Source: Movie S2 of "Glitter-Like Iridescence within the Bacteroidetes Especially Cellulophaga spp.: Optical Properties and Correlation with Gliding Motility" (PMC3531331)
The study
The authors compare marine and terrestrial Bacteroidetes strains, including all Cellulophaga species, on several culture media. They photograph colony iridescence, measure reflected light at different angles, and examine colony edges by microscopy to test whether iridescence is linked to gliding, a form of movement over surfaces without flagella or pili.

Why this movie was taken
It is part of the close inspection of colony edges. It shows the marine bacterium Cellulophaga lytica CECT 8139 (not the mutant isolated in the study), grown on Cytophaga (CYT) agar and filmed at the extreme edge of a colony; a companion movie shows another edge position. A small block of agar carrying the colony was cut out and inverted on a coverslip. Imaging is phase contrast, with no fluorescent marker; the bacteria are the dark rods on grey. Single panel, one photo every 3 s for about 1 min (19 frames). The objective was 40× or 100×, not stated for this movie; no scale bar or clock is visible in the frames supplied.

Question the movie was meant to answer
Do cells at the extreme edge of the colony change position within about a minute, and if so, how, and how are they arranged relative to one another?

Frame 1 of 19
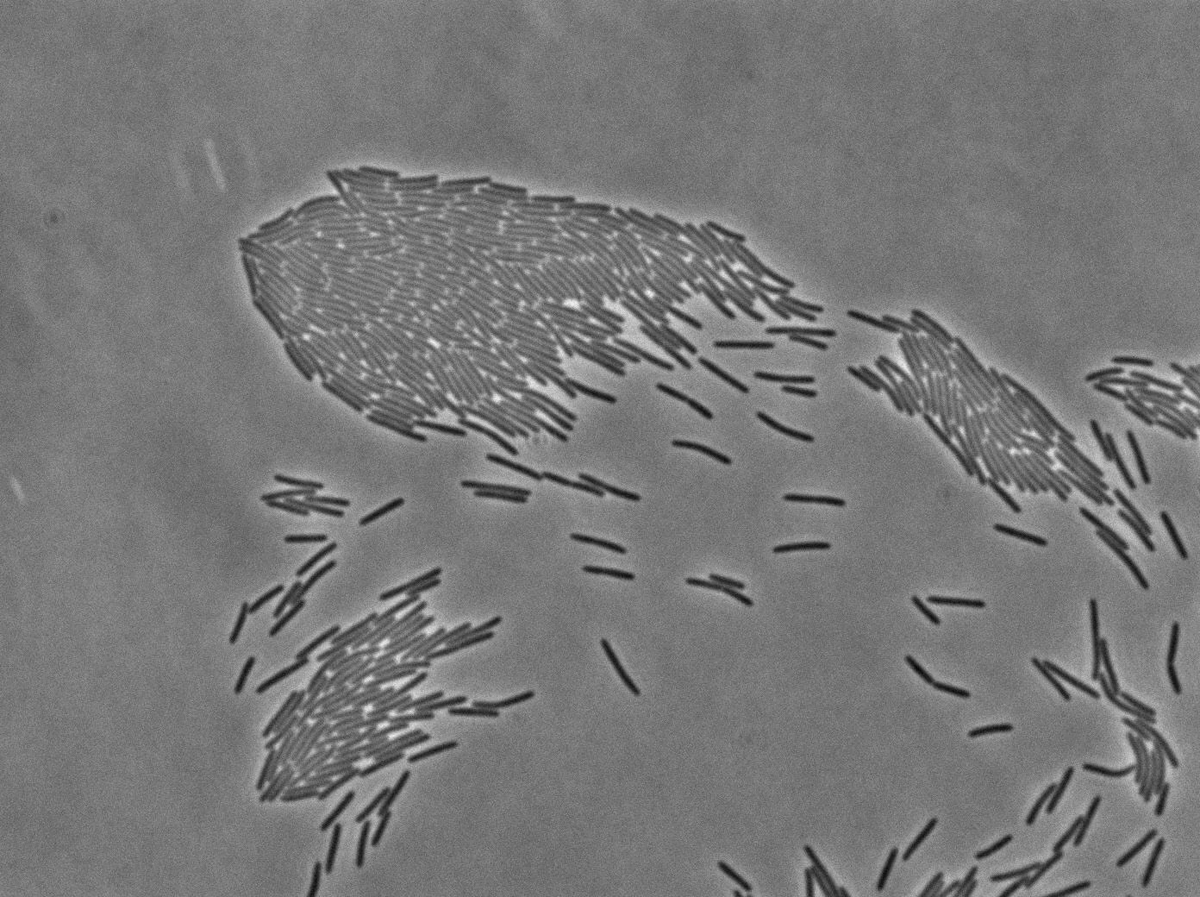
At the rim of its colony, *Cellulophaga lytica* spreads as flat rafts of tightly aligned rods with single cells scattered between them, a sparse, apparently one-cell-thick fringe. The species has no flagella or pili to move with. In its relative *Flavobacterium johnsoniae*, a motor driven by the proton gradient and tied to the type IX secretion machinery carries adhesins such as SprB along the cell surface; where these grip the substrate, the rod slides along its long axis. *C. lytica* probably uses similar machinery, though nothing here labels it. The movie tests whether edge cells glide within a minute and whether order survives the movement, which matters because iridescence is thought to need regularly packed cells.

In this still, the largest raft holds hundreds of rods lying side by side, their orientation turning gradually across the group. One margin is compact and smooth, while the opposite side frays into loose rods that mostly keep a similar orientation. That asymmetry suggests a leading front with stragglers behind, but a single frame cannot show direction. Smaller rafts repeat the alignment, so order is local rather than shared across the edge. Some rods are bent or joined end to end, probably flexing or nearing division. Rods packed in rafts look paler than isolated ones mainly because of phase-contrast optics, so this need not mean different physiology.

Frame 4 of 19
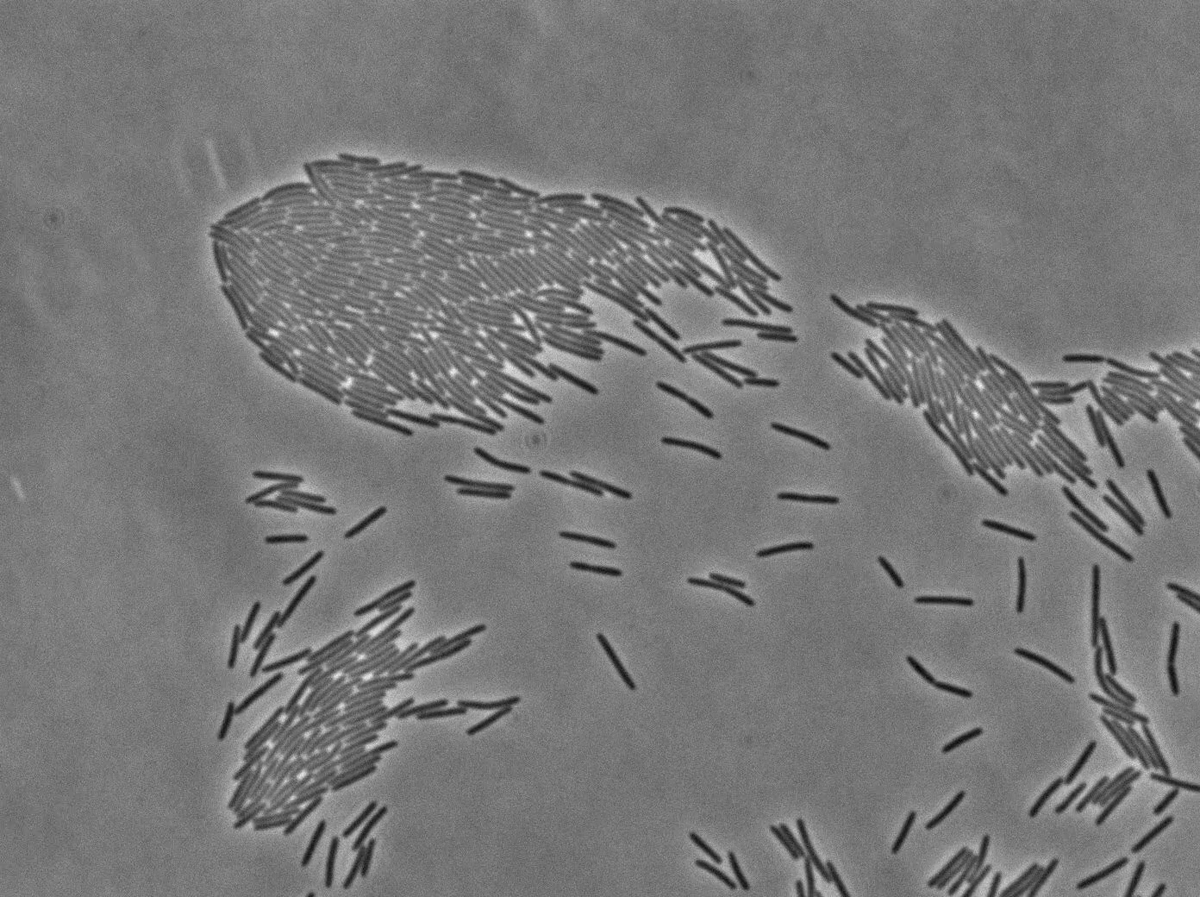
The edge cells glide, and the largest raft travels as a unit: in about 9 s its compact margin advances roughly half a cell length or more while neighbouring rods stay aligned. This supports the earlier guess that the smooth side leads and the frayed side trails. Fixed specks and several stationary rods rule out stage drift, and growth is far too slow to explain it.

Rafts head different ways: the smaller one below advances obliquely along its own rods, so each raft's alignment probably sets its heading. Cells from the raft at the far side close on the middle raft's rear, narrowing the gap.

Single cells vary more. One rod leaves its partner, swings round and glides nearly two cell lengths, while a lone rod behind the large raft slips the opposite way and others barely move. Cohesion is therefore not required for gliding. Side-to-side contact probably keeps raft cells in step, although adhesion or a shared fluid film could contribute.

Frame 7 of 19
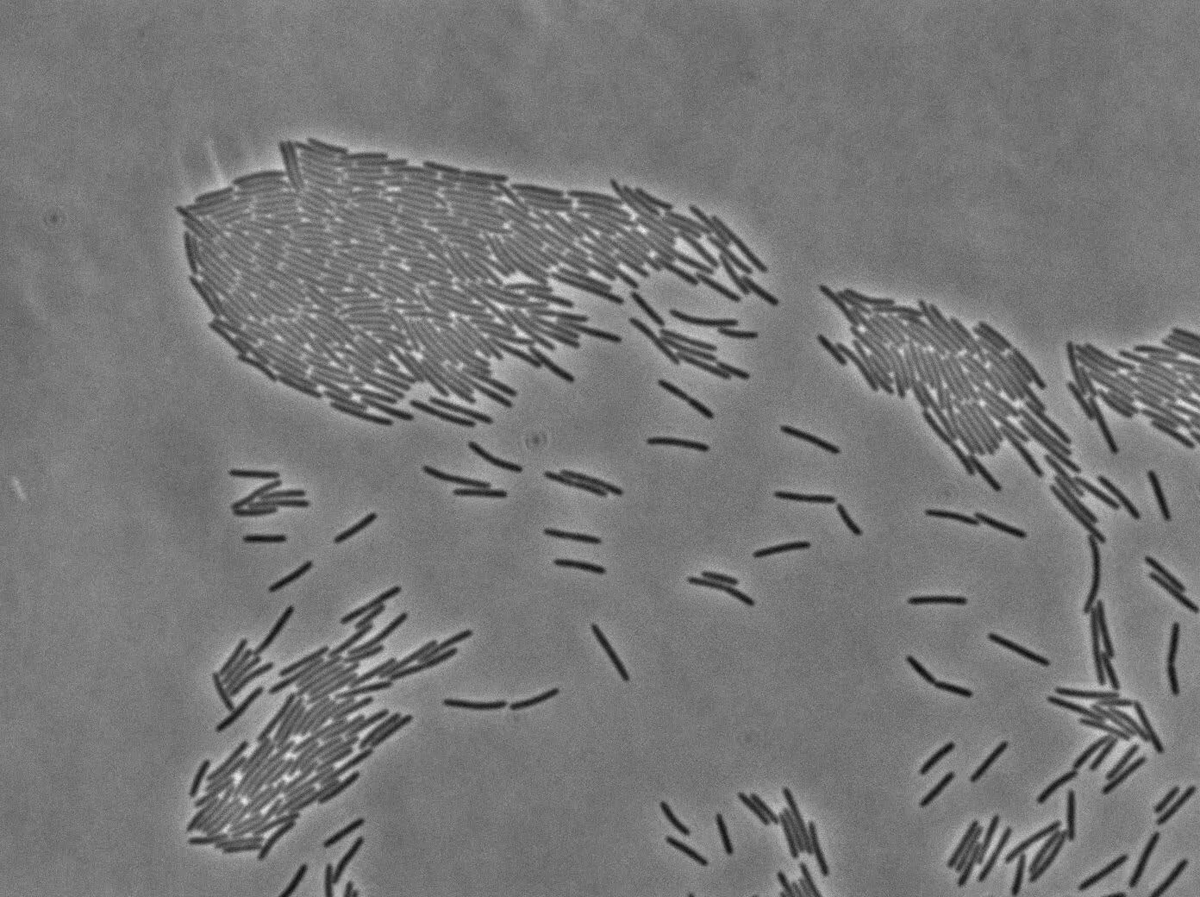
The rafts keep gliding as living, changing groups: they recruit, lose and realign cells while holding their headings. The large raft's front advances just over half a cell length again, about the earlier pace, but its frayed rear moves only about half as far. Front and rear cells therefore differ in speed, and slippage between neighbours probably lets the tail loosen.

Contact appears to help make the order. One lone rod swings toward a nearly stationary rod, meets it at an angle, lies parallel beside it, then slides past until they sit almost end to end. Steric alignment of stiff, self-propelled rods could explain this without signalling, and the sliding argues against permanent adhesion.

The bridging cells noted earlier join the middle raft's rear, but the gap to the far raft then reopens. The lower raft sheds two rods from its tail: they slide along each other until they lie almost end to end, one hardly moving while the other glides away backward. Leaving a raft can therefore mean travelling against it, not just falling behind. Some isolated cells and end-to-end pairs barely move, so motility remains uneven.

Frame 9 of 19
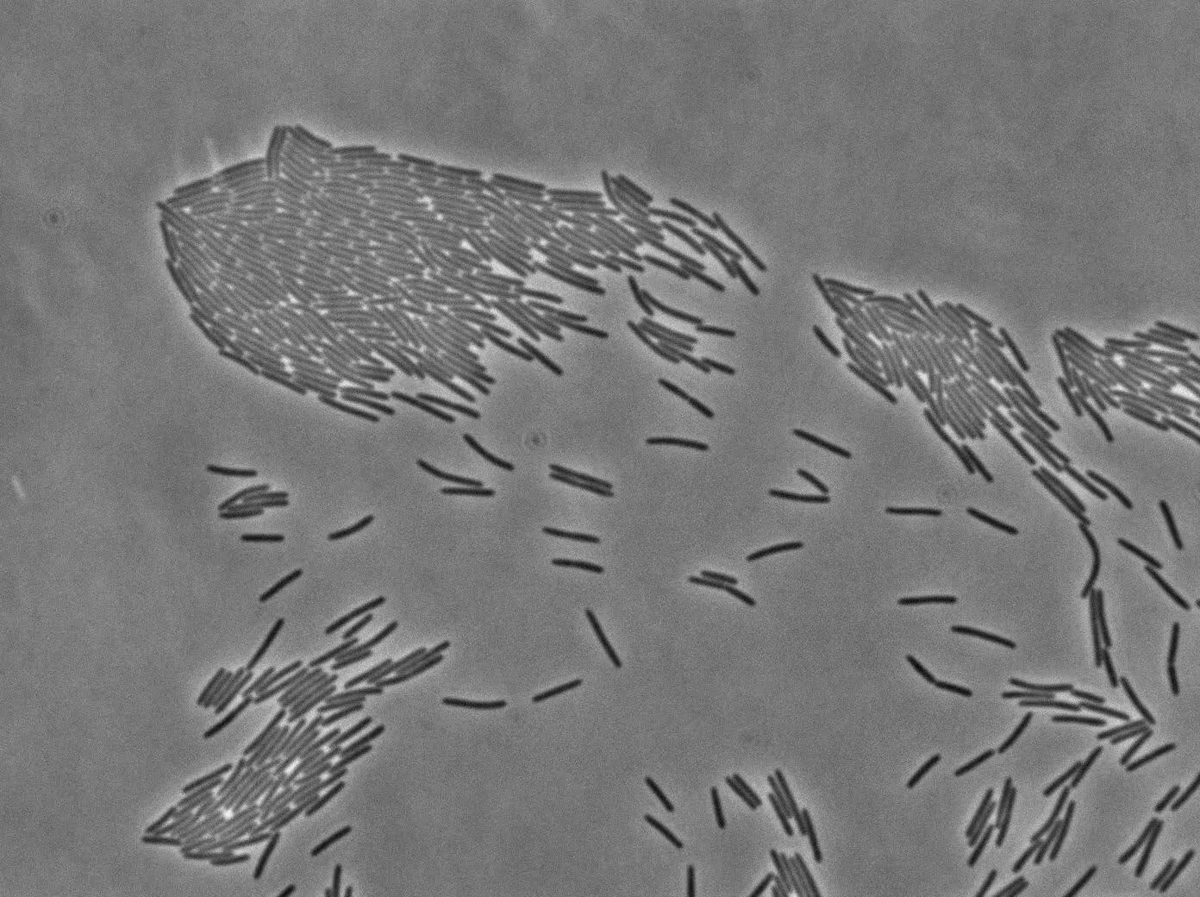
Each group keeps its own gliding pace. The large raft's front covers about a third of a cell length in 6 s, its earlier rate, while the lower raft's front gains nearly a full cell length. The lower front outruns its rear, so the raft stretches and its blunt front becomes a point. Near it, a fanned cluster with one crosswise rod closes into a parallel bundle, again consistent with contact aligning the cells.

A stream peels away from a junction of differently oriented rods and strings out behind its leading tips. Cells there probably separate because their long axes, and so their headings, diverge.

Two end-to-end pairs come apart as mainly one partner glides off. Both had formed when separate rods slid past one another, so an end-to-end pair here need not be two sisters from a division. A bent pair stays put. Contact does not always align cells: a short rod slips past a longer neighbour's tip to its other side, still angled. Crosswise rods bulge outward from the large raft's flank at two places, one near the front and one near the tail, perhaps squeezed by cells moving behind them.

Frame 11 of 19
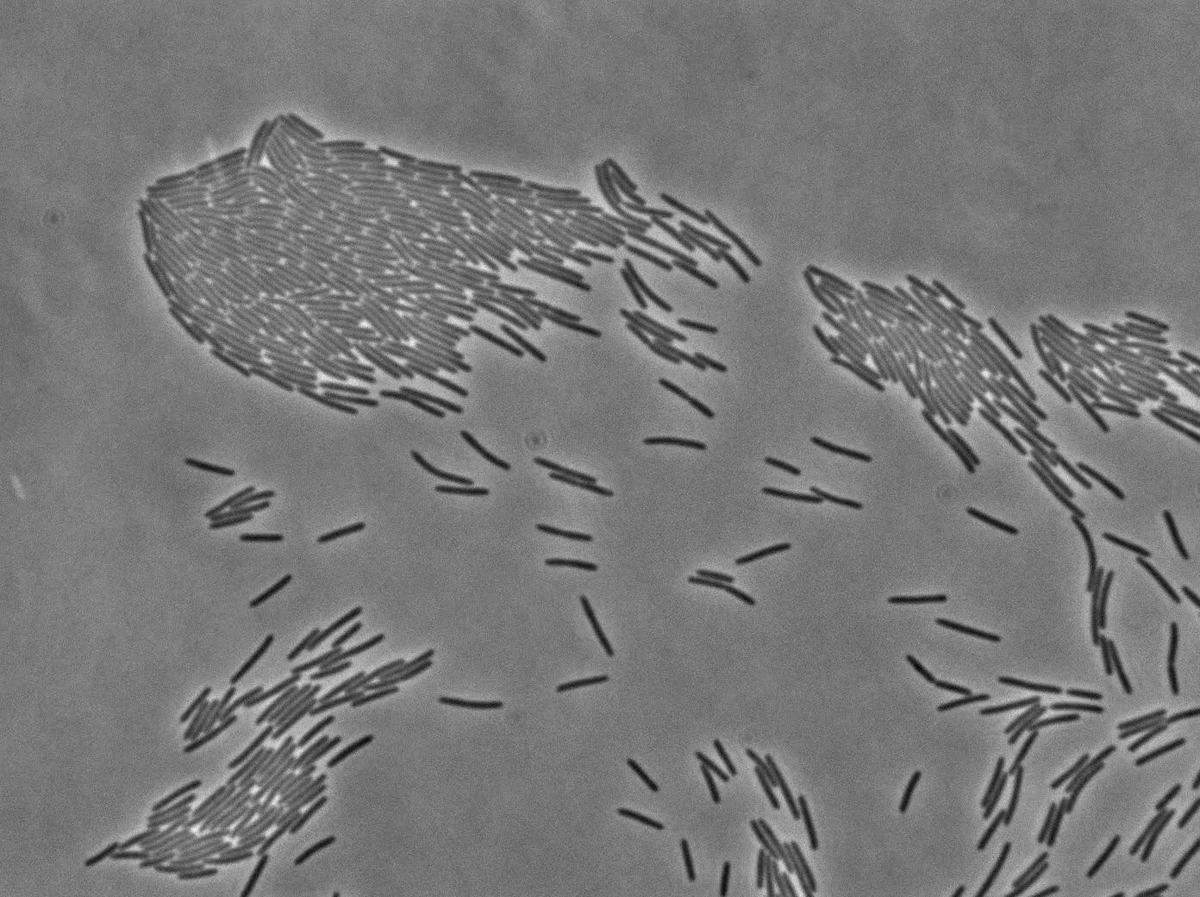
The edge is still reorganising by gliding, and its junctions are brief meeting points, not fixed attachments. Where the peeling stream met other rods, the crossing opens: the stream glides on, while rods on another side draw up behind the curved file trailing the middle raft. Their long axes set where they go, so a mixed contact splits into separate groups. The stream's leading rod reaches the bent pair, which does not budge, so gliding cells do not necessarily push a neighbour along.

Among lone cells, one rod glides about one and a half cell lengths in 6 s and draws partly alongside a nearly stationary one. The short rod from the last note instead slips free, showing again that contact need not hold cells.

The large raft's front keeps its pace, but its extreme tail lags and a gap widens, supporting the loosening seen earlier. At the lower raft's tip, a single rod now projects ahead, probably gliding faster than its raftmates.

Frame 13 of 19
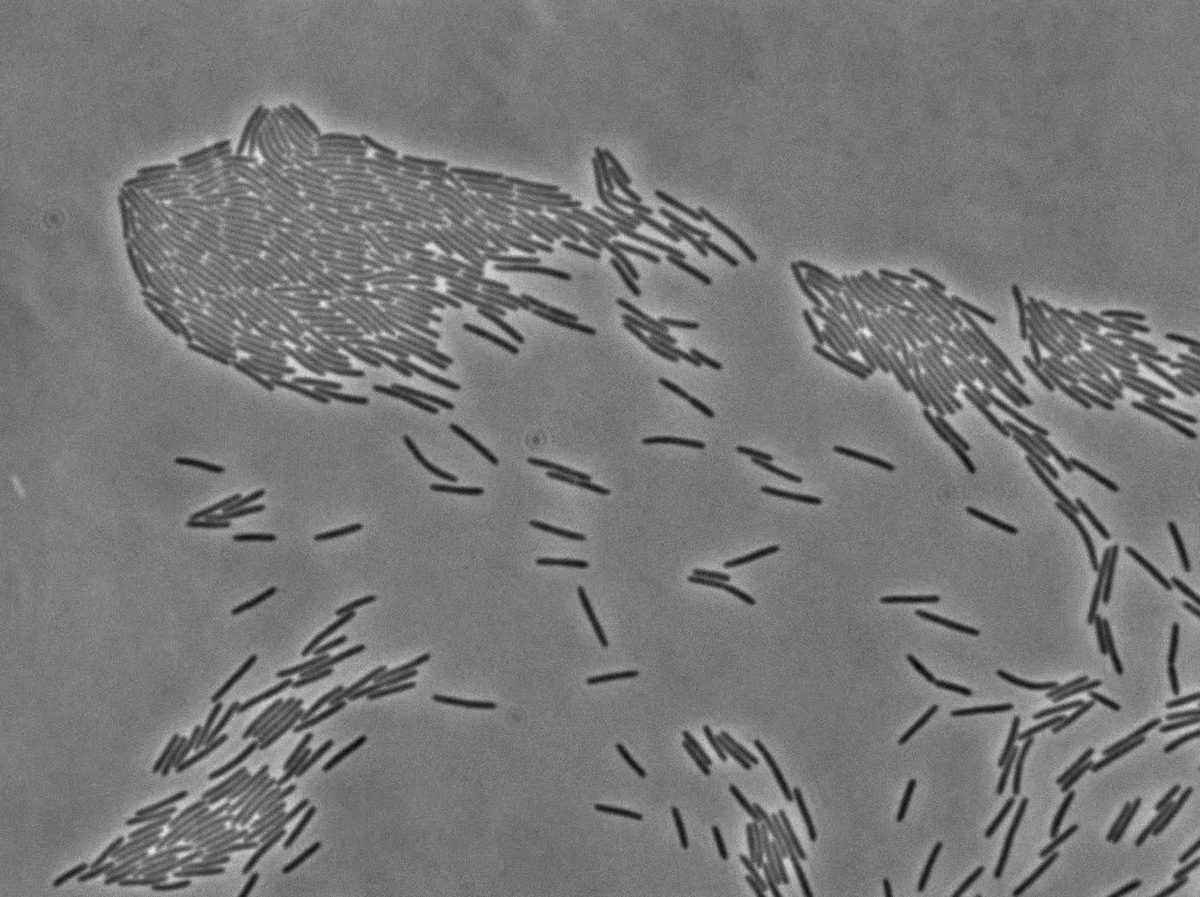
The edge cells keep trading partners as they glide, and contact redirects them as well as aligning them. The peeling stream's leading rod swings to a steeper angle at the bent pair, then glides past and separates; the pair itself stays put. A rod behind it curves where an arriving bundle meets its rear, probably elastic bending under contact force. A rod beside the curved file turns toward the file's axis and joins its flank. A lone rod peels off a nearly stationary neighbour and falls in behind a shorter moving one.

Alignment does not always last: the small bundle that closed earlier now splays into a wedge. Two lone rods glide opposite to most cells, so no shared flow simply carries everything along.

The large raft keeps its pace, but its flank bulge, now a fuller fan of crosswise rods, barely shares that advance and protrudes outward, suggesting that axis steers motion. The lower raft is splitting behind its advancing front, though its tip rod stays with it.

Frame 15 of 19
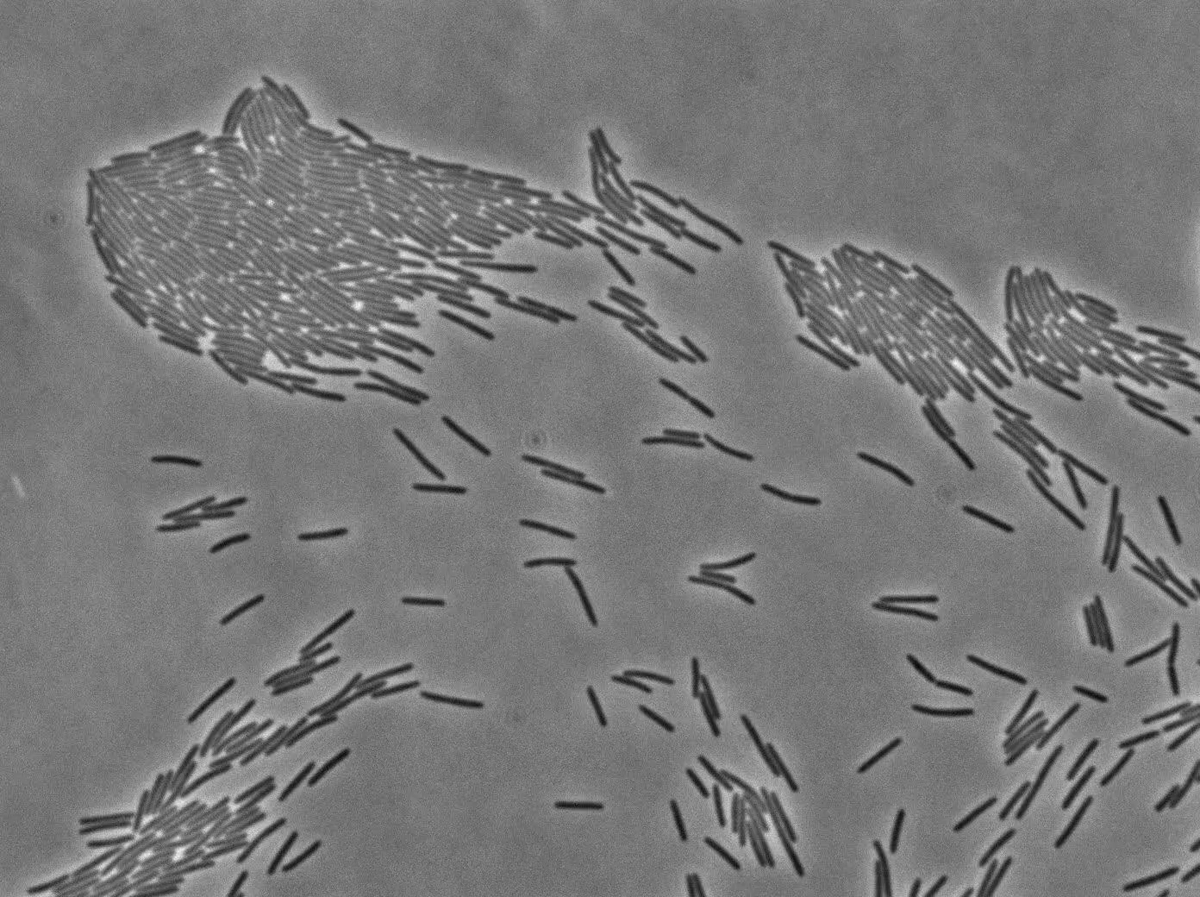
The edge keeps breaking and remaking its groups, and gliding cells often settle beside slower neighbours. A short rod and its follower glide about a cell length or more toward a nearly stationary rod; the short one draws alongside. Elsewhere lone rods slide against or beside others at shallow angles. Grip or frictional drag could slow them at contact, though these pauses may be brief.

The curved file behind the middle raft breaks, leaving several rods packed as a small parallel bundle. Where the far raft closes on the middle raft's rear, its leading rods now stand steeply, forming a fan, perhaps because blocked cells are turned by those pressing behind.

The large raft's front gains roughly half a cell length, and its bulge extends outward comparably, as its crosswise axes predict. This is probably no speed-up: cells across the field step about twice as far into the last photo, as if one photo were missing, so the interval is nearer 9 s and the pace unchanged. The lower raft's apparent split was temporary: trailing rods have caught up with its flank as its own tip runs out of view.

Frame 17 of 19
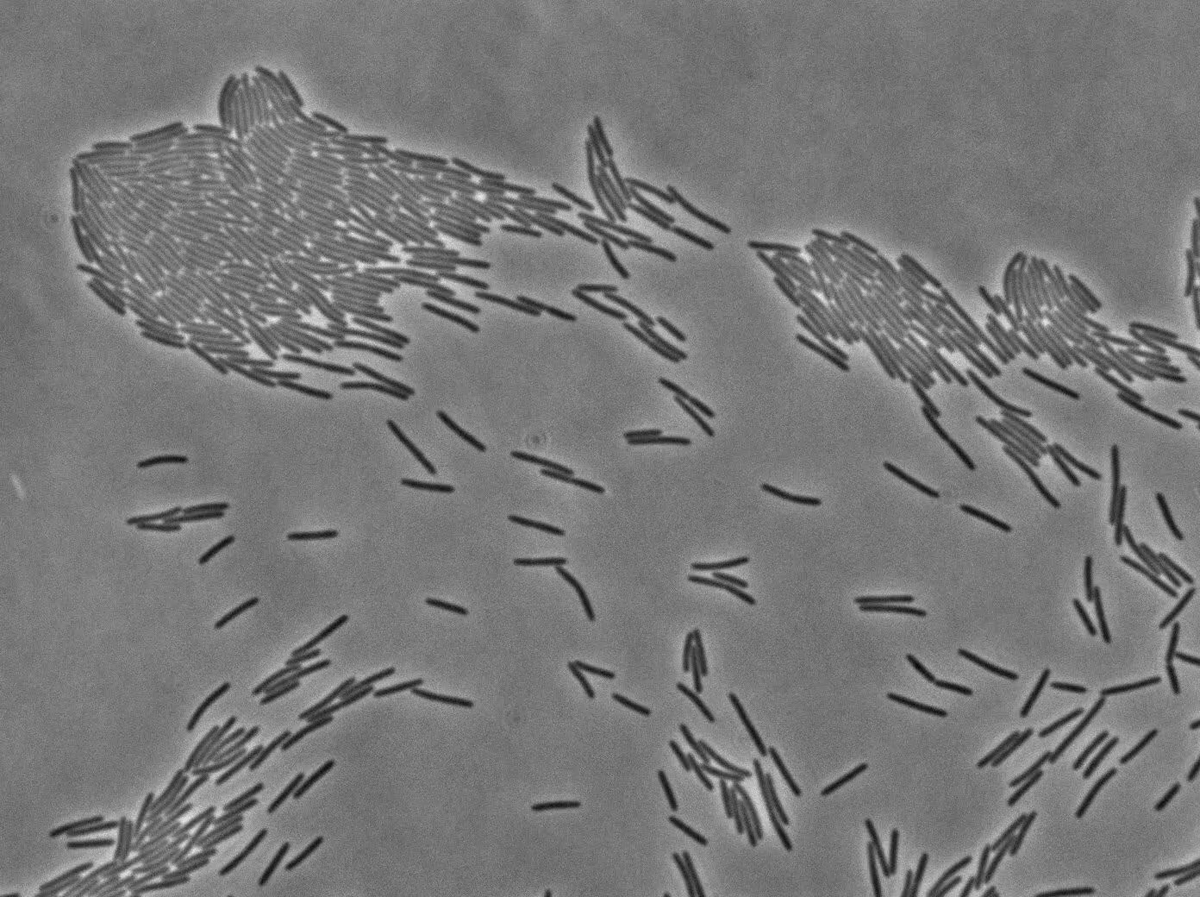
The edge cells keep pairing and separating while the rafts glide on. A lone rod leaves its two neighbours, swings to a steeper heading without reversing, the same end leading, and draws partly alongside another rod nearly a cell length away. Two overlapping rods glide apart in opposite directions, one meeting a steeper cell tip to tip. Close contact therefore imposes no shared direction, and opposing motion again argues against bulk flow. A compact bundle of parallel rods also shears lengthwise and opens, whereas a small wedge beside the lower raft narrows as it advances. Alignment looks easily made and lost, probably because cell-cell adhesion is weak relative to gliding force.

The far raft's fanned front now touches the middle raft's rear, but its rods remain angled, so joining does not immediately merge their orientations. The large raft's front gains about a third of a cell length, its usual pace; its bulge keeps moving outward.

